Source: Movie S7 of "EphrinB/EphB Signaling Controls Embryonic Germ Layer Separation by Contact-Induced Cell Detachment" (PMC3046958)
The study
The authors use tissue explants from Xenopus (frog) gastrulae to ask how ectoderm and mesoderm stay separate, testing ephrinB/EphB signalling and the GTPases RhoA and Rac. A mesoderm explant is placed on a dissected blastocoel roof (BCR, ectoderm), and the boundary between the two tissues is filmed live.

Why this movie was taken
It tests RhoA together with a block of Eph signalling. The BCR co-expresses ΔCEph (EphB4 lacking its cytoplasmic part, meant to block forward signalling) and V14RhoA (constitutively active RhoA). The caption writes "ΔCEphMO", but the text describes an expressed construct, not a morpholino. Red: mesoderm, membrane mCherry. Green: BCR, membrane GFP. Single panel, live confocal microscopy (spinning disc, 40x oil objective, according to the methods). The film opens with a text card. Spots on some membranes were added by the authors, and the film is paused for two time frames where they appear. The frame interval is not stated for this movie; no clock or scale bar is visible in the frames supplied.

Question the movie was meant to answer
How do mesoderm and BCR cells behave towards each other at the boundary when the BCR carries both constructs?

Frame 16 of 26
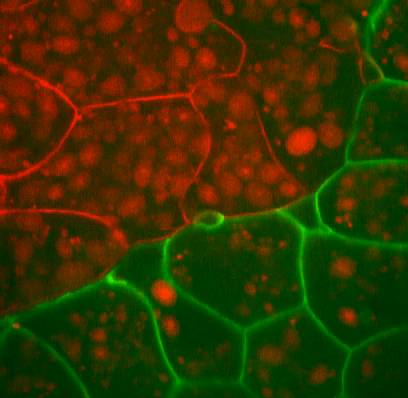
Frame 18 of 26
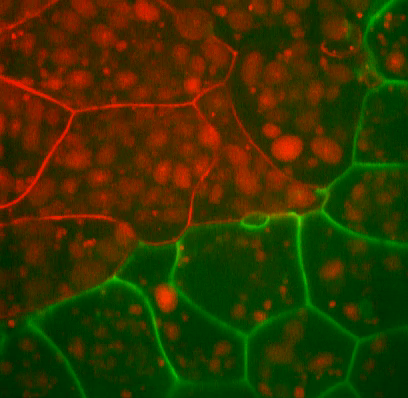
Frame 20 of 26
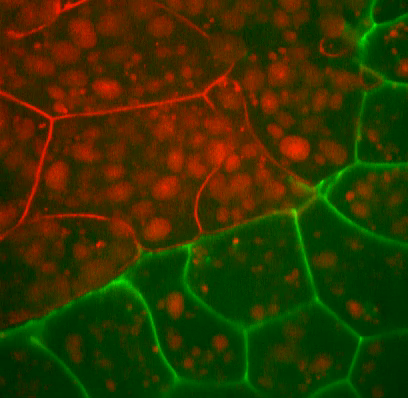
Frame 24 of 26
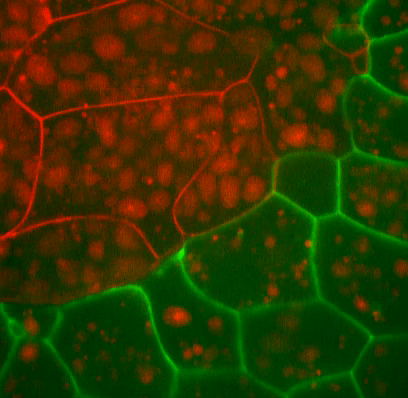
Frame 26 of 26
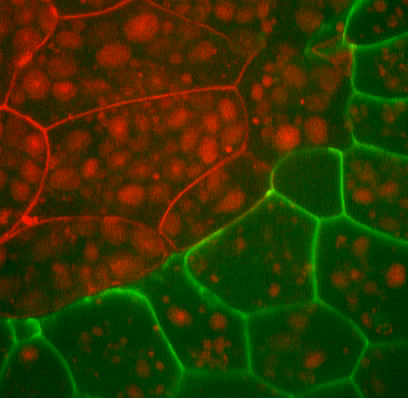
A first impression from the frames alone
Small GFP-positive spots appear within mesoderm territory. Seen: a compact GFP spot lies away from any roof outline in frames 22, 23 and 25. In frame 25 it lies ahead of the pointed roof wedge. A fainter speck may lie on the central cell's far junction in frame 21. It is not obvious in frame 24. Established: Eph-ephrin complexes can be removed from contacts by trans-endocytosis, and Eph truncation can change which cell internalises them. Inference: the spot could be roof membrane taken up by a mesoderm cell, the tip of a thin roof process cut by the focal plane, or debris. Uptake would be a way of ending adhesion that does not need the roof receptor's tail.

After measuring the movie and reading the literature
Green roof-labelled speck sits at mesoderm cell corner
One small green spot noticed inside the red mesoderm late in the film is faintly present at the same place, the edge of a round mesoderm body, in every frame from 5 to 26, so it is not newly appearing there; a slice of out-of-plane roof tissue or trapped debris is likelier than membrane freshly swallowed during detachment, but one focal plane cannot decide.

What cannot be settled comes first: a single focal plane cannot show whether the spot joins the roof above or below, or whether it is inside a cell, and there is no film of a roof with truncated Eph alone. The one connection test possible, a green thread in the plane to the nearby roof wedge, was negative in five of five frames.

In this film red mesoderm lies against a green roof carrying truncated Eph and active RhoA. The first reader noticed green spots well inside the mesoderm in frames 21-25 and asked whether mesoderm cells had swallowed roof membrane as a way of letting go.

The green signal is real: 20-41 robust deviations above background in frames 22, 23 and 25, with no leak from red. But it is not new at frame 21. A matched search finds excess green at the edge of the same round red body in 22 of 22 frames from 5 to 26, beating all 60 comparison sites in each. It moves with that body. Against a single object, two green maxima are present in frames 6-9, and frame 11 is weak, so continuity is inferred. The frame 21 speck is separate, just beyond the tip of a roof spike seen one frame earlier.

In its bright frames the spot lies where a mesoderm junction ends. Its brightness jumps between late frames, as a shifting focal plane could cause, though the supporting correlation is modest. In the sister film with active Rac, a broader green patch occupies a mesoderm corner in 16 of 16 frames. The mounting drawing puts the roof behind the explant. Roof material entering gaps between mesoderm cells is thus a simple source for both. Trapped debris is nearly as good, and the spot's travel with the body up to 165 pixels from the roof fits debris well.

Uptake is known at Eph-ephrin contacts, and ephrin-dependent uptake puncta occur in Xenopus vegetal cells. Here no uptake event is seen, the signal is far from the visible roof by frame 5, and a green inclusion also occurs in a film without truncated Eph. Uptake is unsupported but not excluded. Of the reader's alternatives, a process cut by the focal plane fits best.

The paper neither mentions nor plots these spots. Its figure crops of this film omit the region, and its other data on this construct are separation scores. What remains is one spot in one film and a related patch in another, cause unknown. Interest is low.

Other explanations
1. Extracellular GFP debris or shed roof fragment between mesoderm cells, about 32%. For: stays with the round body, no thread. Against: the broad wedge in S8 does not look particulate. Not separable from the best reading without depth.
2. Roof membrane trans-endocytosed by a mesoderm cell, about 12%. For: known at Eph/ephrin contacts, with ephrinB1-dependent uptake puncta in Xenopus vegetal cells. Against: signal already there in frame 5, 71 px from visible roof; 0 uptake events seen; it stays at the edge of the body. Uptake before filming or out of plane is not excluded.
3. GFP-positive or autofluorescent inclusion native to the mesoderm, about 10%. For: S4 shows a green inclusion in a mesoderm cell without ΔCEph. Against: the S7 spot is at a junction end, not in yolk-filled cytoplasm.
4. Noise, compression or bleed-through, about 1%.

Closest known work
Nearest: PMC6781437 (passages opened), Gulp1 and EphB/ephrinB trogocytosis, with ephrinB1-dependent membrane-uptake puncta in Xenopus gastrula vegetal cells and ΔC partners used to force one-way uptake. Same: the uptake idea. Differs: tagged proteins, many puncta, endoderm; here one membrane-GFP spot and no uptake seen.
PMC5836524 (passages opened): clathrin/Eps15R in EphB2 trans-endocytosis, cell lines.
PMC5589415 (passages opened): Xenopus endoderm cell rear taken up by macropinocytosis.
PMC5537356, PMC4172438 (searched inside): later work on this boundary; no uptake passage found.
Source PMC3046958 (opened): retraction fibres and protrusions probing the cleft.
Left as new: only that roof-green material can be seen at a mesoderm corner away from the visible boundary in two movies; no mechanism.

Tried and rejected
Bleed-through and noise rejected. Appearance at frame 21 rejected. The first random-position null was too lenient, since spots were picked as maxima; replaced by a matched search. Thread to the wedge looked for, not found. Automated spot counts across movies returned no output and are not used; S1-S4 were judged by eye only. Folders other5 and other6 could not be viewed. Mesoderm masks in a check leaked into the roof in many frames.

